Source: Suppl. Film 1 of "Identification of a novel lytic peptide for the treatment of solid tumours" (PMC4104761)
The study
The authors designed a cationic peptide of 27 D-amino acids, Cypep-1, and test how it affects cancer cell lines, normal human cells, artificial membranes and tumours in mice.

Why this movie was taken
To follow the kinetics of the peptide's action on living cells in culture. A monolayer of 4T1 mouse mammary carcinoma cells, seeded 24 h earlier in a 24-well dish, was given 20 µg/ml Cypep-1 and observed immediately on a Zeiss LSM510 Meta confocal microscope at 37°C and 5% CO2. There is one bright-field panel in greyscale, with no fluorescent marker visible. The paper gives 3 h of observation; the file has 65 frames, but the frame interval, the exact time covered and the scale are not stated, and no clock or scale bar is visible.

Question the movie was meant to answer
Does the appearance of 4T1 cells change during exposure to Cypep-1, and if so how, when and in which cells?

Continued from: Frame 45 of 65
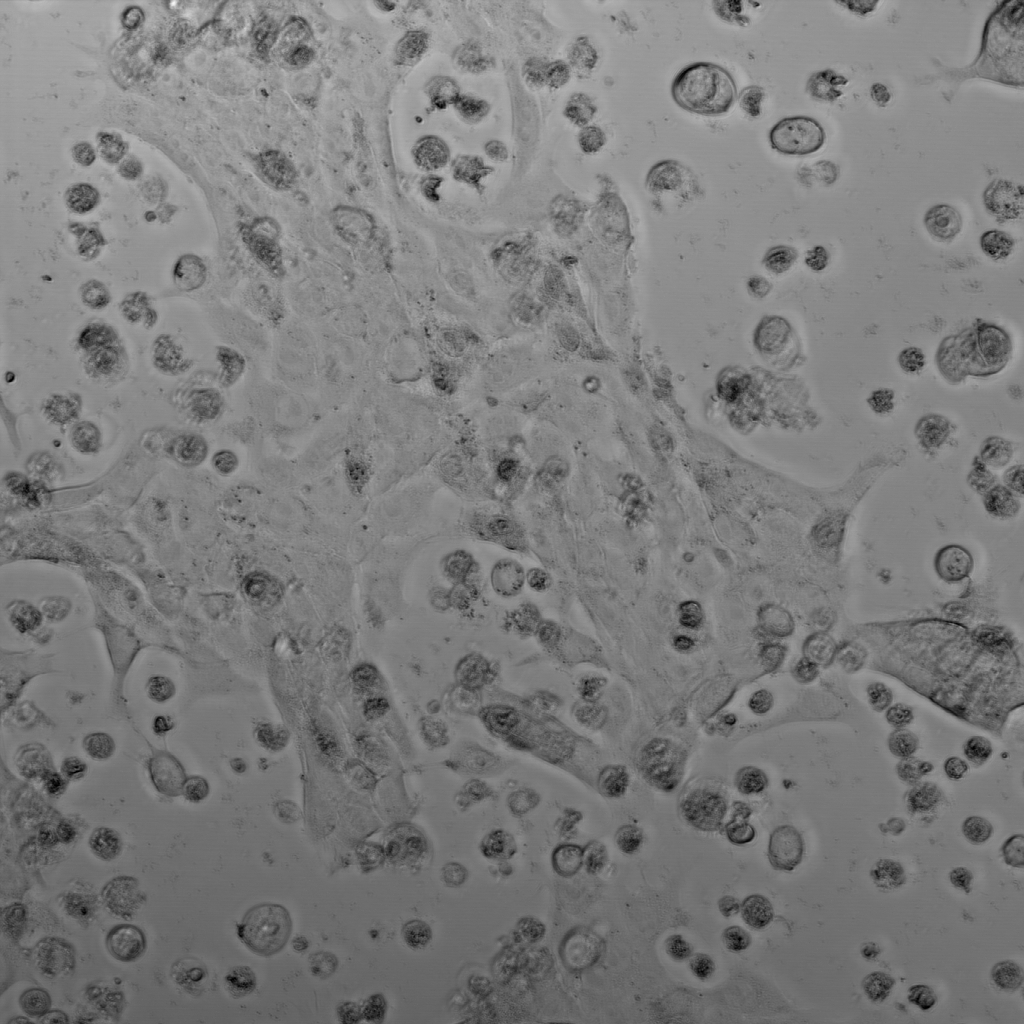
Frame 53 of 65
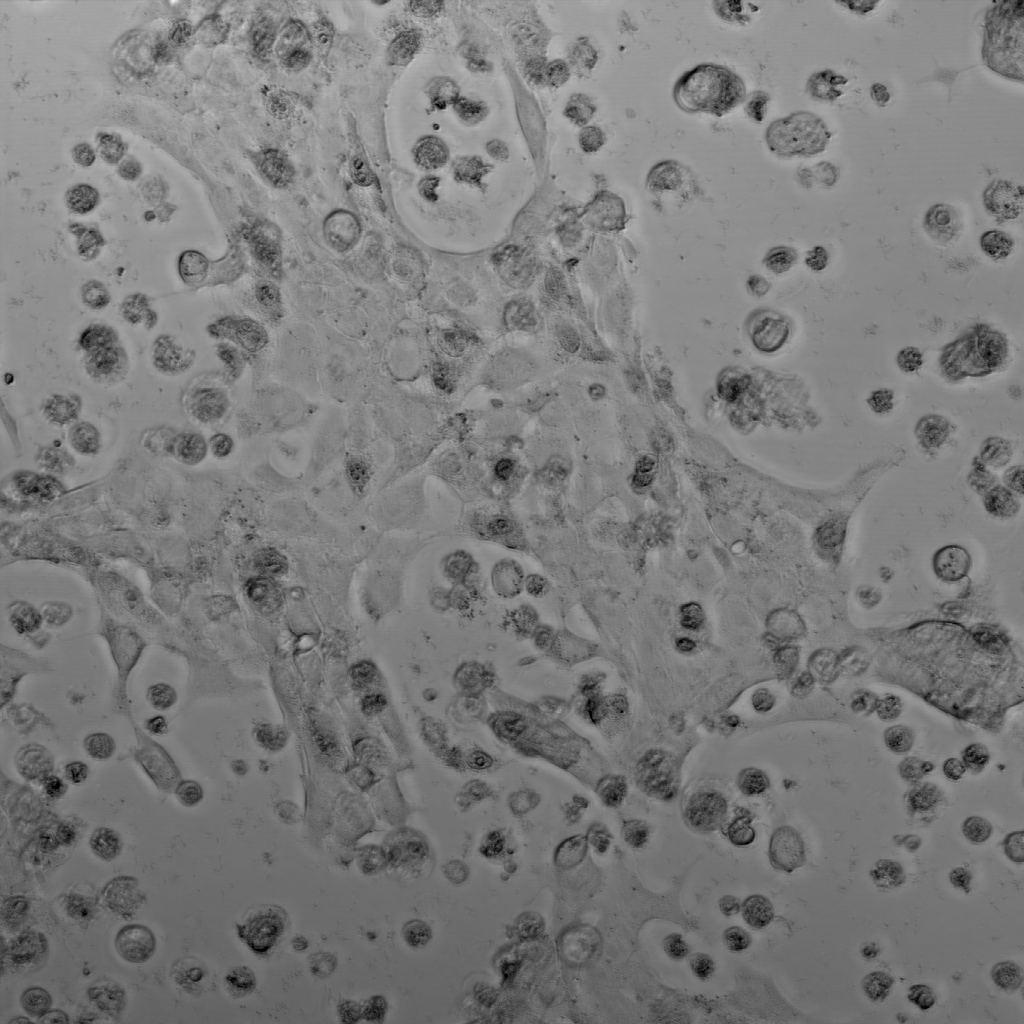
Several 4T1 cells now rupture within a few frames of one another. In the lower left gap the pale, rounded cell darkens and turns granular as the companion dsRed film of this same field shows it losing over 90% of its label between frames 45 and 47. A flat labelled cell in the upper left sheet follows between frames 47 and 48, and another in the lower right strand between 48 and 49, each turning granular with a sharper nucleus. The three lie far apart, and many labelled neighbours stay bright, so each membrane seems to fail on its own.

The sheet is also pulling apart from within, probably because actomyosin contraction is outpulling weakening cell-cell and integrin contacts. The oval gap extends downward as its margin thickens, with a flat cell beside it bunching into a spindle. Crescent-shaped seams open gradually in the central sheet, and an irregular cell rounds into a crisp sphere.

In the right-hand gap, an unlabelled oval cell loses its smooth rim within about two frames and becomes mottled and slightly larger, fitting membrane breach. The two-lobed cell collapses and darkens. The neighbouring sphere loses its pale bulge but keeps its dsRed, so that bleb was reversible.

Without an untreated culture, Cypep-1 remains a plausible, unproven cause.

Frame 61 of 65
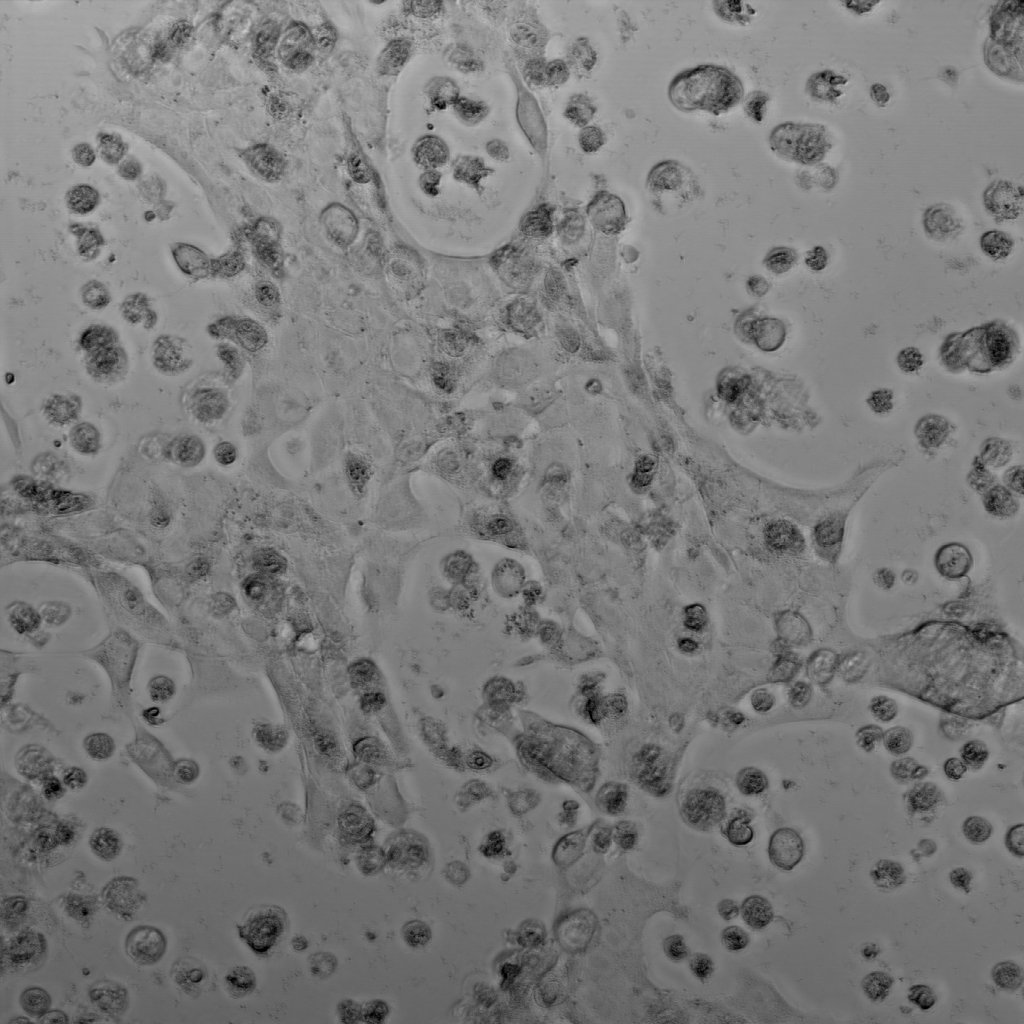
Contraction and surface blebbing now dominate among the 4T1 cells. The long, textured cell in the lower central gap holds its shape at first, then shortens abruptly into a dense oval, leaving a pale remnant at its retreating end, probably as cortical actomyosin outpulls its last adhesions. In the right-hand gap, the large dark cell gains a smooth, pale bulge, and the cell in the upper right corner bulges as its process thins to a stalk. Pressure pushing membrane off a weakened cortex would explain this, in early apoptosis or after sublethal membrane damage.

Injury also continues, though the companion dsRed film of the same field shows no further abrupt loss of label. In the right-hand strand a flat cell's nuclear region turns mottled over a few frames, then condenses within one frame into a dark, granular body at the same spot, which favours death in place over a settling cell. On the left, the flat cell attached to the tethered sphere collapses into a granular body, and the sphere is drawn into an angular shape. The oval cell thought breached earlier condenses on one side. A vacuolated sphere at the far right grows slowly more mottled, without a sudden breach. Much of the sheet still holds.

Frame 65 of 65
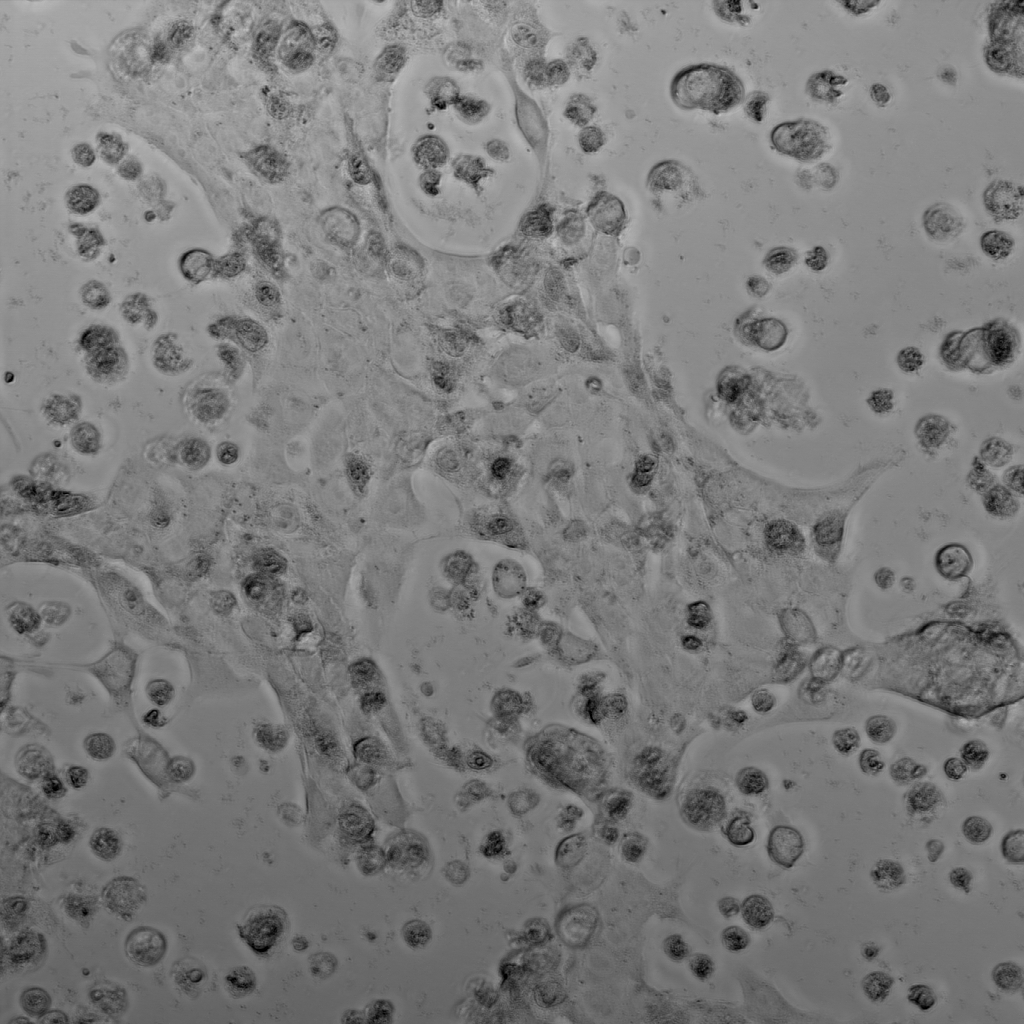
The 4T1 culture ends the movie still contracting and changing shape, with no final wave of lysis. The large cell in the lower central gap completes its retraction: its pale trailing remnant disappears and it rounds into a plump, textured oval, probably because cortical actomyosin tension is no longer resisted by integrin anchorage. The tethered cell on the left turns from angular to a crisp-rimmed sphere over a few frames, beside its collapsed neighbour, so its contraction appears reversible. The cell in the upper right corner loses the stalk to its old process, leaving a small, dark scrap of cytoplasm behind on the plastic.

In the right-hand gap, the oval sphere becomes smoother, while the large dark cell below enlarges its pale middle bulge, so blebbing persists. Some seams in the sheet narrow as others remain, and a few loose cells shift beside its lower margin.

Overall, this movie shows scattered rounding, condensation and membrane breach, alongside a partly intact sheet. In the companion dsRed film of this same field most labelled cells still hold their protein at the end. That fits gradual, heterogeneous toxicity, but without an untreated culture it cannot assign the injury to Cypep-1.

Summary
The 4T1 sheet stays flat while integrin and cadherin contacts balance actomyosin tension and intact membranes hold their ion balance. Cypep-1 is expected to challenge the membrane. Bright field cannot show a breach directly, but the paper's companion dsRed film covers this same field, and labelled cells that rupture lose their protein. Times are in frames; if 65 frames span 3 h evenly, one frame is about 2.8 min.

At frame 1 the sheet is coherent. By frame 14 (about 37 min) many round, granular cells, often already dead-looking, have settled from above, while the sheet keeps its area and two round cells reattach. At frames 17 and 21–22 (about 45–59 min) the first sheet cells abruptly lose dsRed and turn granular. Another follows at frame 35, while seams open and one cell crosses the sheet. At frames 46–49 (about 2.1–2.3 h) three distant cells rupture. By frame 53 the sheet is separating internally, probably as tension outpulls weakened contacts. At frames 61–65 blebbing and retraction continue, but much of the sheet remains attached.

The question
The movie answers this partly. The 4T1 cells do change: little injury in the attached sheet by frame 14, then scattered darkening and rounding from frame 17, and accumulating dark bodies, seams, retraction and blebs by frames 45–65. Loose cells and sheet cells are hit at different moments, with no common lytic wave. At least six places, out of roughly three dozen labelled cells, lose most of their dsRed suddenly, so some membranes do fail, while most labelled cells still hold label at the end. Unlabelled cells cannot be tested this way. The rise in round cells by frame 14 mostly reflects settling and should not be counted as killing. Without an untreated culture or a known frame interval, the movie cannot show that Cypep-1 caused the injury or give exact kinetics.

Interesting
1. Each rupture takes one to three frames, yet the ruptures spread over more than 30 frames. This could reflect a damage threshold reached at different times, through varied surface charge, peptide binding or repair. The timing is fairly certain, the mechanism a guess. Labelled peptide with propidium iodide, beside an untreated well, would test it.

2. Some shape changes reverse: a sphere's bleb disappears by frame 53 while the cell keeps its dsRed, and the tethered left-hand cell is drawn angular, then regains a round, crisp rim by frame 65. Sublethal damage followed by cortical repair is possible, as is ordinary remodelling. Calcium imaging and peptide washout would help.

3. A granular look does not prove rupture. The teardrop-derived sphere turns coarse and vacuolated at frame 22, yet holds its dsRed to frame 65. It could be injured but sealed, or stalled in mitosis; confidence is low. A nuclear stain and dye exclusion would tell.

